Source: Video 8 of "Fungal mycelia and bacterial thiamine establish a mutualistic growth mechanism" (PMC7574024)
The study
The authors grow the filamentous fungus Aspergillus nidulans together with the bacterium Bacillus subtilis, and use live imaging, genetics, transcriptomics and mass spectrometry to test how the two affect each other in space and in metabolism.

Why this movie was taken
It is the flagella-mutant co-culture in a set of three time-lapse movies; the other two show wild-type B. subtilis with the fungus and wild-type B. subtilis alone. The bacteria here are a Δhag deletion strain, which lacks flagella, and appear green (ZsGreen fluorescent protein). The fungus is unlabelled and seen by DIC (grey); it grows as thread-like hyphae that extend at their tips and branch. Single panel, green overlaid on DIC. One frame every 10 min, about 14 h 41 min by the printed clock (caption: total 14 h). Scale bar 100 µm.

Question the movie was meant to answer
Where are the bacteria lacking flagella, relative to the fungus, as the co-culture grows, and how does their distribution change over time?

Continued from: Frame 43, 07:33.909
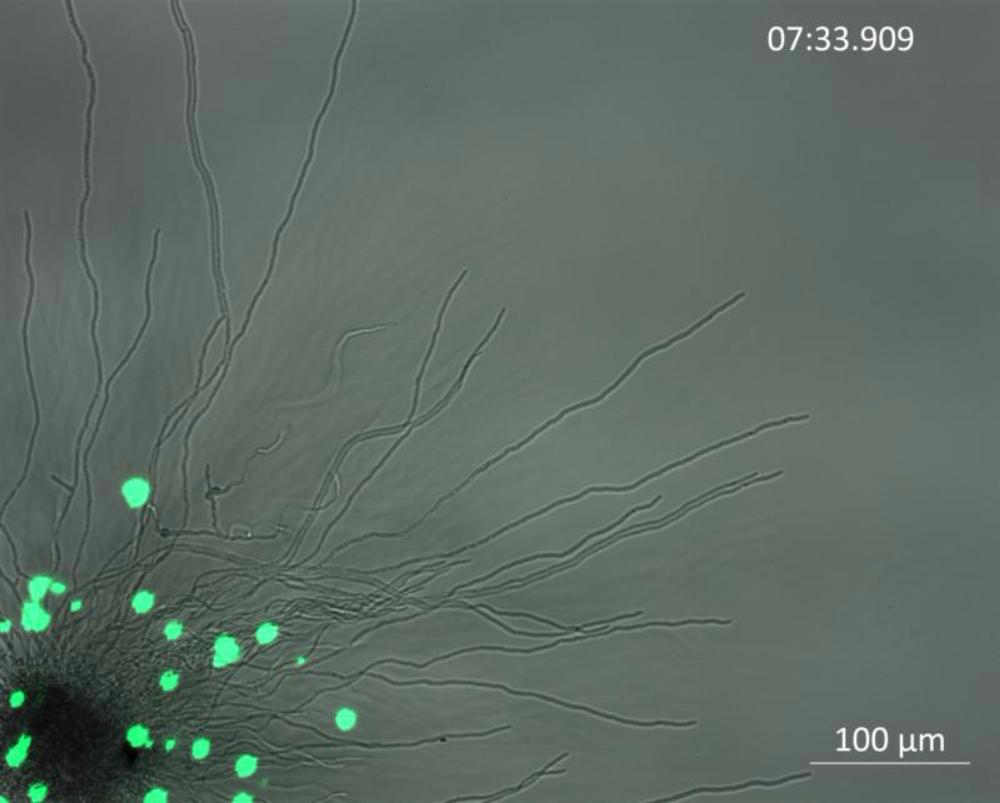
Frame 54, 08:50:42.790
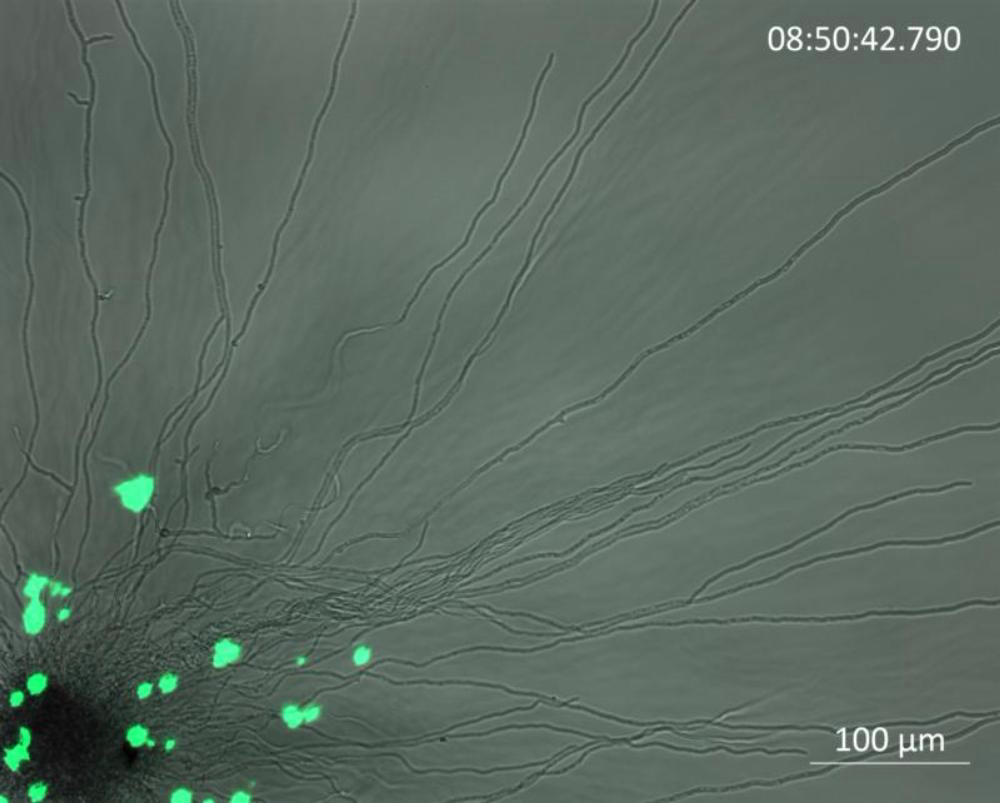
The fungus now combines front extension with branching, while the flagella-less bacteria are shuffled among its older hyphae. A leading tip holds about 21–24 µm per 10 min, so its acceleration has levelled off, perhaps because vesicle delivery or fusion at the tip is saturated. A slower hypha rises from about 14 to 20 µm per 10 min. Several short lateral branches emerge far behind tips, opening new growth sites.

One ZsGreen-bright clump moves out more than 80 µm by 08:30, then falls back about 25 µm. Meanwhile the previous outermost clump retreats about 35 µm and later shows two lobes, and two others apparently move inward, one onto the fungal mass. These opposing paths weaken my idea of a shared flow pulse; local film currents or shifting hyphae fit better.

The large stationary clump widens and turns angular with no visible arrival, so division is likely, though flattening could contribute. No bacteria follow the front, now about 400 µm or more beyond the outermost clump.

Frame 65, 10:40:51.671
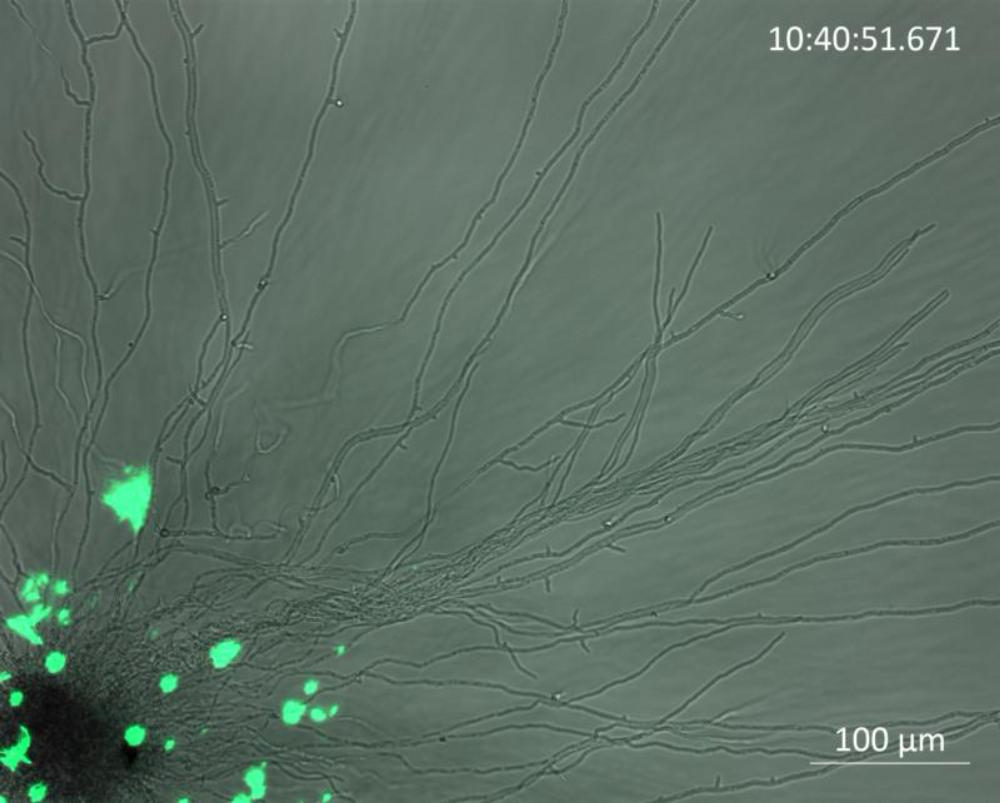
The fungus is filling in its colony behind the front: a second wave of hyphae emerges from the dense bundle and advances at about 21–23 µm per 10 min, matching the earlier plateau. A lateral branch on an older hypha gains only about 50 µm over the whole 110 min, and another reaches the hypha beside it, but fusion cannot be judged.

The largest ZsGreen-bright clump of flagella-less bacteria grows from roughly 25 to over 40 µm long without a visible arrival, and its footprint nearly doubles in 110 min, strengthening the case for division. Its frayed edges after 10:20 suggest that daughters or chains spill along nearby hyphae, though individual rods are unresolved. The cluster closer to the fungal mass breaks into irregular pieces, and faint specks appear between clumps, possibly shed cells.

One outlying clump slides about 70 µm inward by 09:20, then is about 50 µm farther out again 10 minutes later, far too fast for growth, so transport still lacks direction. Bacterial biomass increases among older hyphae, with no net advance toward the tips.

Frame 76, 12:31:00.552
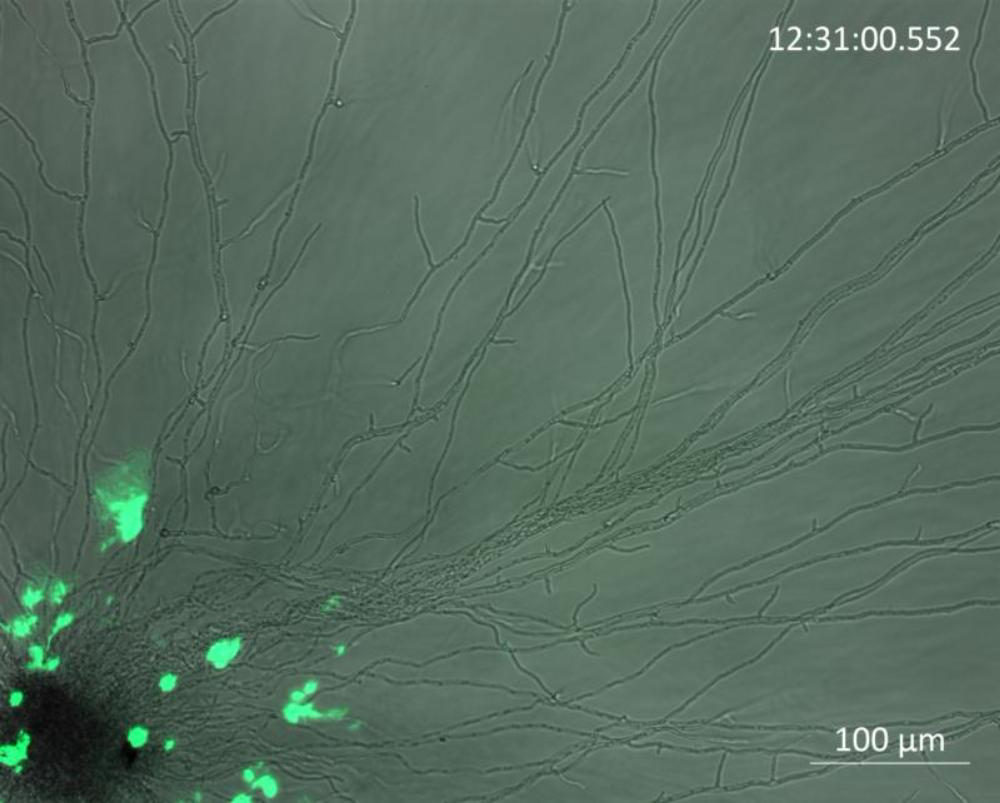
The flagella-less bacteria begin to spread loosely from their clumps, although most stay among the older hyphae. From about 11:20, the outward side of the largest clump fades from ZsGreen-bright to a thin veil, which creeps roughly 6 µm farther out by 12:31 while the bright core shrinks toward the fungal mass. The patch as a whole does not gain signal while its footprint widens, so cells thinning out of the pile between the hyphae explain this at least as well as new division does. What moves them is a guess: surface sliding, or wetting by the liquid film. Lysis, weaker reporter signal or cells rising out of focus could also dim that side, and signal saturation hides how thick the core is. Two smaller clumps join and draw out a faint tail of about 15 µm, so dispersal only as intact clumps no longer covers everything. Jumps continue too: a small fragment rests beside another clump, then moves about 45 µm outward between 11:50 and 12:10 and stops on the hyphal bundle.

The second-wave hyphae advance at about 18–24 µm per 10 min before leaving view, while many lateral branches fill the interior. Two branch tips meet, but fusion is unresolved. No bacteria approach the front.

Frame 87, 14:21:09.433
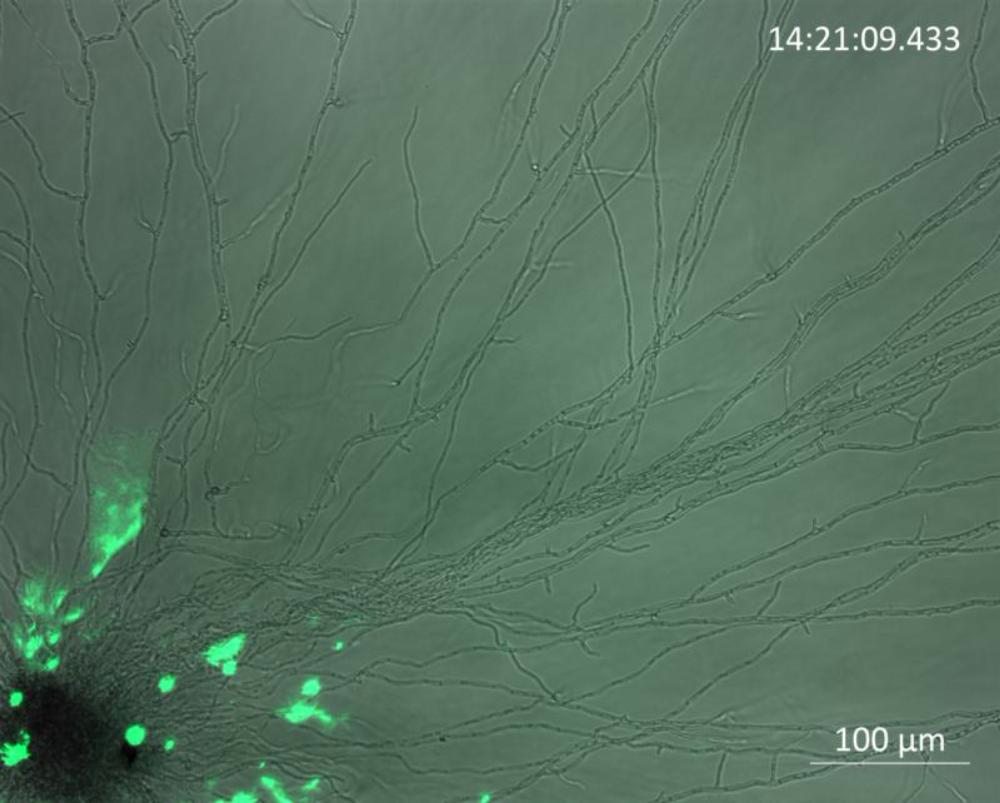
The flagella-less bacteria now spread mainly by loosening and thinning out between older hyphae, without catching the front. The largest ZsGreen-marked patch lengthens from about 60 to 90 µm as its core breaks into flecks. Its faint outer veil creeps roughly 10 µm outward, and a bright tail extends about 15 µm toward the fungal mass after 13:41. Lysis or reporter loss alone would not enlarge the footprint. The total signal of the patch changes little as it lengthens, so the likeliest reading is that cells already present slide or are drawn out into a thinner layer; division may add to this but is not needed. The patch stays between two bordering hyphae, which probably channel it.

Clumps near the fungal mass become streaks aligned with hyphae, and another gains a lobe by 13:11 that later pulls away, perhaps a detached piece. A small clump appears at the field edge by 12:51 and then stays; its origin is out of view.

The fungus keeps filling in: two branches gain about 50 µm each, only 5 µm per 10 min, while many laterals stall. The pair of branch tips that met have crossed and grown on, so their contact did not end in tip-to-tip fusion.

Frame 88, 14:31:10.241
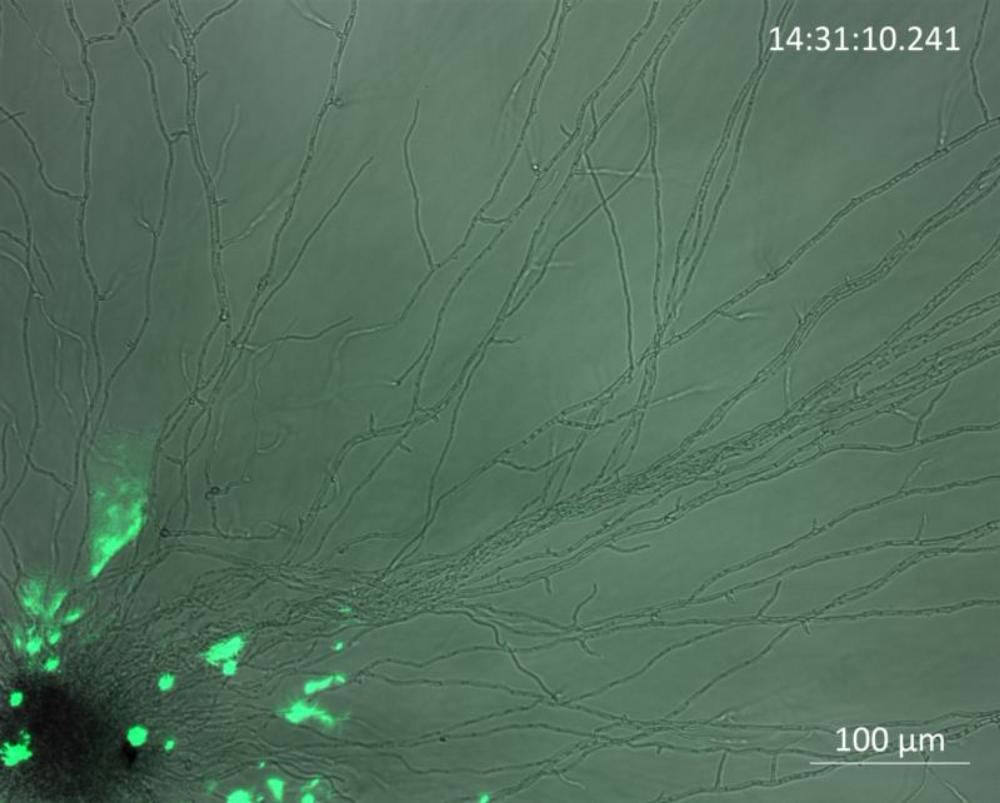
The flagella-less bacteria still rearrange locally among the older hyphae, with no advance toward the tips. One compact ZsGreen-bright clump, about 11 µm across, becomes a strip roughly 25 µm long lying along a neighbouring hypha, while the branched clump beside it holds. More than doubling in length within 10 minutes is too fast for division alone, so cells already present were probably drawn out in the liquid film along the hypha, perhaps as a weakly bound clump loosened.

Clumps at the lower flank of the fungal mass do the opposite, pulling from streaks into more compact shapes, so the streaks I described earlier were not all lasting spread. A small speck brightens at the base of the hyphal bundle, having either moved outward or come into focus. The largest patch barely changes, as expected if it spreads slowly rather than in jumps.

One fungal branch extends about 5 µm, its earlier slow pace, and the other gains less.

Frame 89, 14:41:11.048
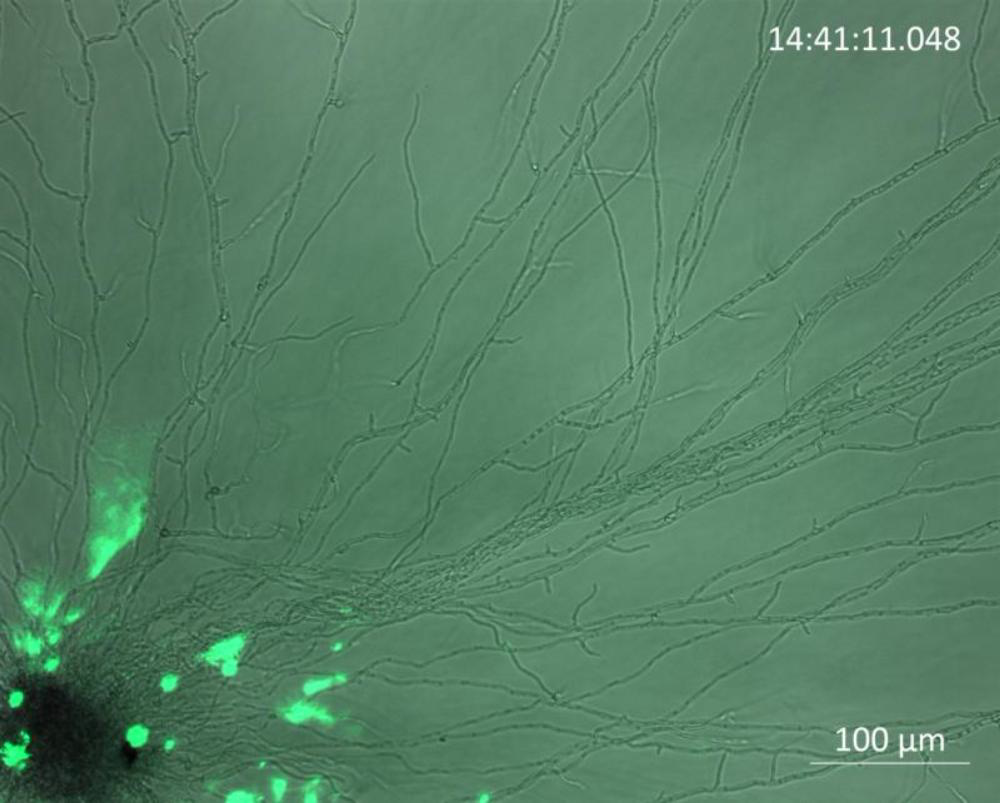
The flagella-less bacteria end the movie held among the older hyphae, with only local rearrangement. The strip drawn out in the last interval keeps its length of about 25 µm, so the cells probably re-adhered along the hypha after one quick displacement. One compact clump shifts 2–3 µm outward, and two pieces at the lower flank of the fungal mass merge into a streak again, consistent with loosely held clumps reshaping back and forth. The largest ZsGreen-marked patch keeps its outline between its bordering hyphae, as slow spreading would predict. The uniform rise in haze, present even on open ground, is a display or exposure change, not new bacteria.

One fungal branch adds about 4 µm and the other about 2 µm, still slow. Over the whole movie, bacterial biomass increases and clumps are carried or loosen locally, but without flagella the bacteria never keep pace with the tips. Showing that swimming is the missing ability needs the wild-type movie.

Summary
The two partners share a surface but expand differently. *Aspergillus nidulans* extends at hyphal tips and branches behind them, while Δhag *Bacillus subtilis* can divide but not swim.

During the first 40 min, germ tubes lengthen slowly and the bacteria stay in compact, ZsGreen-bright clumps. The clumps grow in place: isolated ones roughly double their footprint in the first 100 min, then level off. By 02:00 hyphal growth is accelerating. The leader reaches about 17 µm per 10 min by 05:10, and tips plateau near 20 µm from about 07:00. From about 02:50 to 10:40, bacterial clumps jump tens of micrometres outward and inward among older hyphae, join and break up, probably moved passively by the liquid film or shifting hyphae. Around 06:00–10:40 lateral branches and a second wave of hyphae fill the colony, and one stationary clump enlarges, probably by division. From about 11:20 that clump and some others loosen into veils and streaks between hyphae. The big patch spreads without gaining much signal, which suggests cells thinning out of a pile more than new growth. The bacteria never keep pace with the tips.

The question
The flagella-less bacteria remain near the fungal inoculum and among the older, inner hyphae. They start as compact clumps on and just beyond the germlings (00:00), the nearer ones are overtaken by 02:00, and they lie about 260 µm behind the leading tip along its side at 05:10. At 10:40 and 14:41 hyphae cross the whole field, but bacteria occupy mainly the inner region, as larger, looser patches with small outliers.

The movie answers this clearly for visible clumps in this field. It is only partial for dim single cells, for clump identity between frames, and for fronts outside the field. In the paired wild-type movie, small bright groups line the outer hyphae by about 07:00 and are scattered through most of the hyphal field by 09:00, so the mutant's confinement is not simply what any co-culture does. Wild type without the fungus stays near its inoculum until about 12 h, then advances as a dense colony. The starting inocula differ between these movies, so a complemented strain and matched replicates are still needed to blame lost swimming alone.

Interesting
1. Clumps without flagella jump 20–80 µm, then often reverse. Local film flow or moving hyphae could transport non-swimmers over short distances. In the paper's 1 h movie of the same mutant, single rods lie still on a hypha, move tens of micrometres within a minute or a few minutes, then stick again, which fits passive carriage. In artificial liquid films, flow carries non-motile cells, whereas thin films without flow do not (PMC9476585). The movement is certain, its cause is not. Tracer beads and imaging every few seconds would separate flow from hyphal pushing.

2. Growth differs between clumps. Several on or near the fungal mass stay put from 05:10 to 14:41 and keep or slightly lose footprint, while one farther out grows to about 90 µm long. Local nutrient depletion, fungal inhibition, dormancy or sporulation could explain this. I am moderately confident, since clumps could thicken upward unseen. Confocal volumes with growth and sporulation reporters, compared with a Δhag-alone culture, would test it.

3. Late loosening occurs between bordering hyphae. Hyphae may channel surface sliding, which in a *hag* mutant of an undomesticated strain depends on surfactin (PMC1501027). The wild type in the paired movies is strain 168, which cannot make surfactin (PMC11124408); if the mutant shares that background, wetting by the film or a surfactant from the fungus would be needed instead. The loosening is clear; what drives it is open, with lysis possible in dim areas. Single-cell imaging with a dead-cell dye, and added surfactin as a comparison, would discriminate.

